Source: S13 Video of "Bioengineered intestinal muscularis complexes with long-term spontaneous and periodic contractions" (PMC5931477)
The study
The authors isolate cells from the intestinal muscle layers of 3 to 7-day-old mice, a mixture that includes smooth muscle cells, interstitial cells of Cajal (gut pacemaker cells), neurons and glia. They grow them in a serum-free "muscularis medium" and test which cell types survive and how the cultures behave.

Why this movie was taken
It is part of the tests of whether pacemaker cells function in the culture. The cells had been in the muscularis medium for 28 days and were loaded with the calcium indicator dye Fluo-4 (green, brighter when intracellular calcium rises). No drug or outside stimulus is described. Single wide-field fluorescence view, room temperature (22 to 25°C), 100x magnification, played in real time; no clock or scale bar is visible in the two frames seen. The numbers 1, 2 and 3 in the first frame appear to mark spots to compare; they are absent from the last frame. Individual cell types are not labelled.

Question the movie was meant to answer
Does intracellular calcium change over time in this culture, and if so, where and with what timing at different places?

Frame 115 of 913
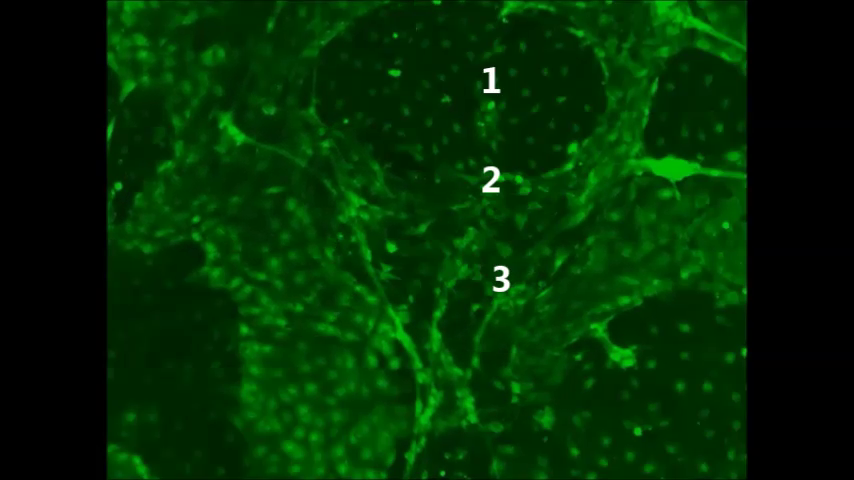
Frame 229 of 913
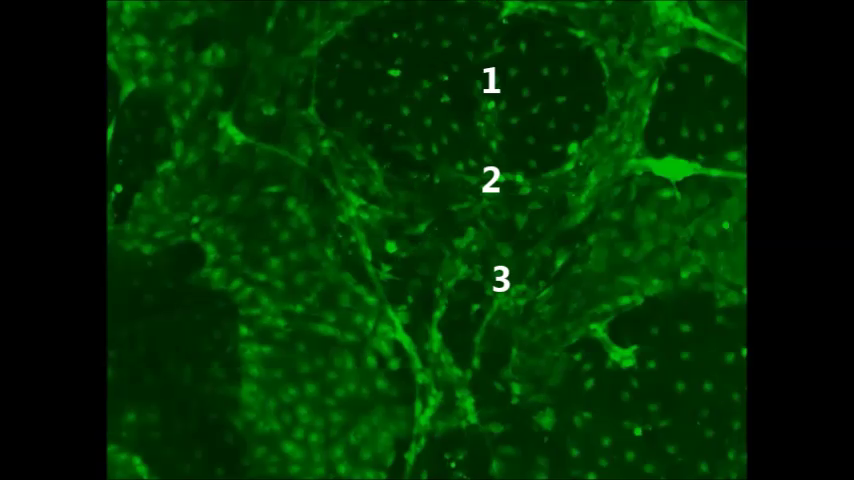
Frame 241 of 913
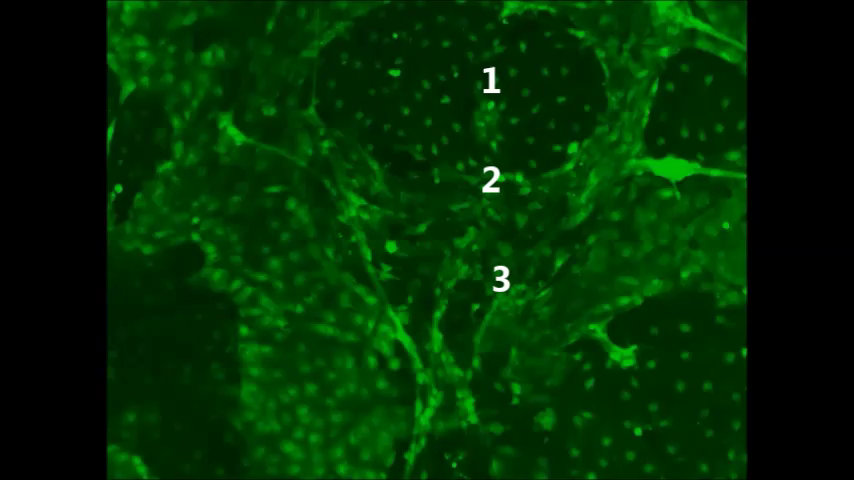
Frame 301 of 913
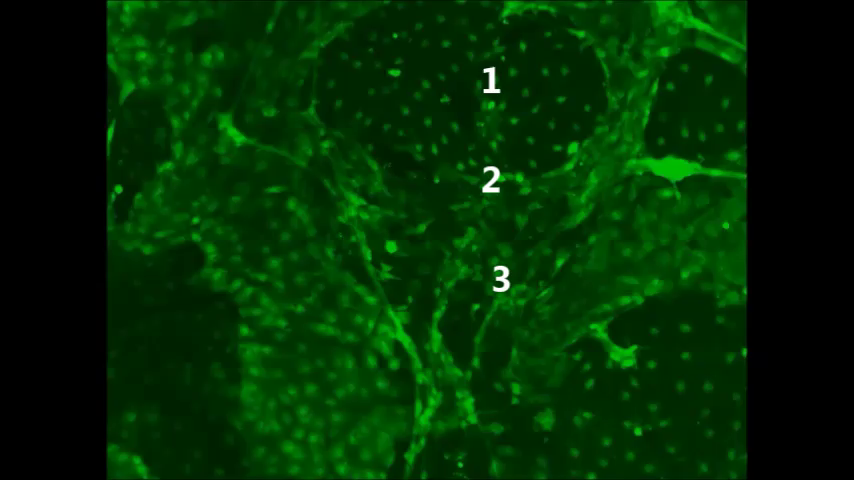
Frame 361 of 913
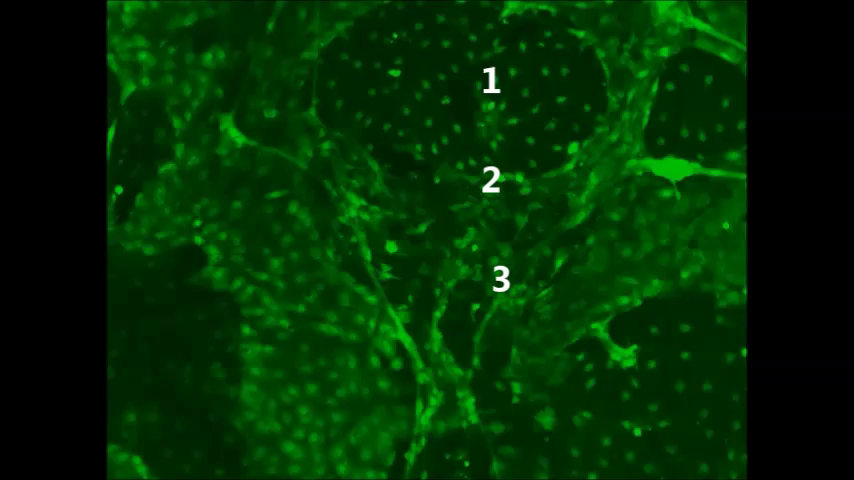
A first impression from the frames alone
The calcium rhythm speeds and slows over the movie, and both strong left-side pulls fall in its fast phases. Seen: the site 3 half-rise times in the notes give successive intervals of 66, 75, 90, 98, 94, 114, 88, 71, 74 and 112 frames. The interval lengthens over the first part, shortens again, then jumps. The strong pull near 36 falls in the 66-frame interval and the one near 717 in the 74-frame interval, the first and third shortest of ten. The interval before the second pull was already short (71), so the pull did not cause the shortening. Inference: a slow shared modulator, such as enteric nerve or glial input, or a slow change in store filling, may both raise pacemaker rate and bring a usually silent muscle region to threshold. The notes treat the left region as having its own schedule; this would link it to the rhythm's rate and not to its phase. Caution: there are only two strong pulls, so chance is a real alternative.

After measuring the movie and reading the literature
Uneven gut-culture rhythm; link to pulls undecided
In one dish of mouse gut-muscle cells the calcium beat varies between about 2.2 and 3.7 seconds, and 2 of 2 strong left-side pulls fall in short intervals, but so few events in thirty seconds cannot show that pulls and rhythm are connected or that nerves drive them.

What cannot be shown comes first: no test available here ties the left-side pulls to the rhythm, and the drug tests that would identify a nerve input were not made on this field.

What is seen is sound. In this culture 11 beats give intervals of 67, 75, 92, 96, 97, 111, 88, 71, 74 and 112 frames at site 3, and right-side movement gives the same sequence independently. That is 2.2 to 3.7 s, varying by 18%. Sites fire in the order 1-2-3 in 10 of 11 beats. The keyframe step every 60 frames was bridged and cannot make this pattern. The first reader's numbers are right.

The two strong left pulls are real (about frames 27-45 and 711-729), and 2 of 2 lie in short intervals. But the same region also made two weaker movements in the opposite direction, near 115-145 and 777-815, and the last lies in the longest interval, so the count is 3 of 4. Chance gives p 0.03-0.08 for two and 0.09-0.13 for four, chosen after the fact. The intervals themselves are not distinguishable from a shuffled order (p 0.13-0.19).

A common interval at three sites does not imply a common nervous or glial input, since sites driven by one pacemaker must share it. In a different dish 10 uM TTX left beating with fluctuating strength.

I considered competition between coupled muscle domains. Right-side contraction nearly fails in 2 of 11 beats, those beside both late left movements. Against this, neither early left movement came with failure, and the 713 pull began after the failing beat at about 706. In the companion calcium movie S12 two domains beat at 1.33 and 2.77 s in one field, but I found no coupling between them: no phase preference (p 0.46) and no effect on strength (R2 0.00). The most economical reading is therefore ordinary jitter of one rhythm with occasional separate left activity, overlapping by chance. Its cause is untested.

The source paper plots only three beats of this movie (Fig 4E), and its code returns one period per region. The nearest known result is joint modulation of interval and strength in intact intestine (PMC7494877); a nerve-driven rate alternation in fetal gut is far slower (PMC11363105). What remains is a description of one culture. Ten minutes of recording, then TTX on the same field, would decide the link.

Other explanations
1. Coupled domains that compete or pull on each other (about 20%). For: right contraction fails in the two beats next to both late left movements, 2 of 4 left movements overall; amplitude waxing and waning in the paper's Figs 5 and S5; joint amplitude and interval modulation known in intact gut. Against: 0 of 2 early left movements came with failure; the 713 pull starts AFTER the failing beat at about 706, so it cannot have caused it; the S12 coupling test found nothing; R610 amplitude is unrelated to preceding interval (rho -0.02).
2. Slow shared modulator, nerve/glia or store filling (about 10%). The needed test, TTX and atropine on the same field for minutes, cannot be run here. For: site 1 to 3 delay tends to be longer with longer intervals (rho 0.54, p 0.11). Against: sites driven by one pacemaker must share its interval; delay follows elapsed time better (rho 0.72, p 0.013); 1 of 4 left movements is in the longest interval; no significant trend; 10 uM TTX in another dish leaves beating with fluctuating amplitude.
3. Recording disturbance: cooling, light, medium flow (about 7%). For: debris, falling brightness, right contraction shrinking with time. Against: a one-way drift does not explain shortening after 547 or recovery at 892.
4. Compression artefact (about 1%): see observation details.

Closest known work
Nearest: PMC7494877 (opened), intact small intestine: contraction amplitude and interval are modulated together at poorly coupled points and waves drop out. Same: variable interval and amplitude in a pacemaker-driven muscle, with weak beats. Differs: repeated regular modulation, intact gut; coupling was the finding there and was not detected in S12 here. 
PMC11363105 (opened): E18.5 mouse gut alternates high- and low-frequency contractions, abolished by 1 uM TTX. Same: rate changes in immature mouse gut, nerve explanation. Differs: fast periods about 60 s long, far slower; nerve basis tested. 
PMC12373395 (opened): chick hindgut organoids, rhythms synchronise through smooth muscle, intervals unchanged by TTX. Same: cultured ICC and muscle. Differs: species, few neurons, slower. 
PMC4740389 (not opened; abstract): noisy weakly coupled ICC network model. 
Left as new: only a description of interval variation and two-direction left movements in this one culture.

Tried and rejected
Slow trend by shuffle: not significant. Coupling between the two S12 domains: none detected, which led me to lower the coupled-domain account from first to second place. Propagation delay as a sign of a shared modulator: follows elapsed time better. Right contraction set by preceding interval: rho -0.02; other left-patch amplitudes did correlate negatively (rho -0.48 to -0.76, some p 0.01-0.04, uncorrected), but these windows include the pulls themselves. Tile onset maps too noisy to show a change of leading site. Whole-field CV of 0.41 after TTX came from a different patch; the arrowed cluster gives 0.08-0.10. Tile-motion maps could not settle whether the large movements pre-date TTX. First tracking run failed, rerun as a check.

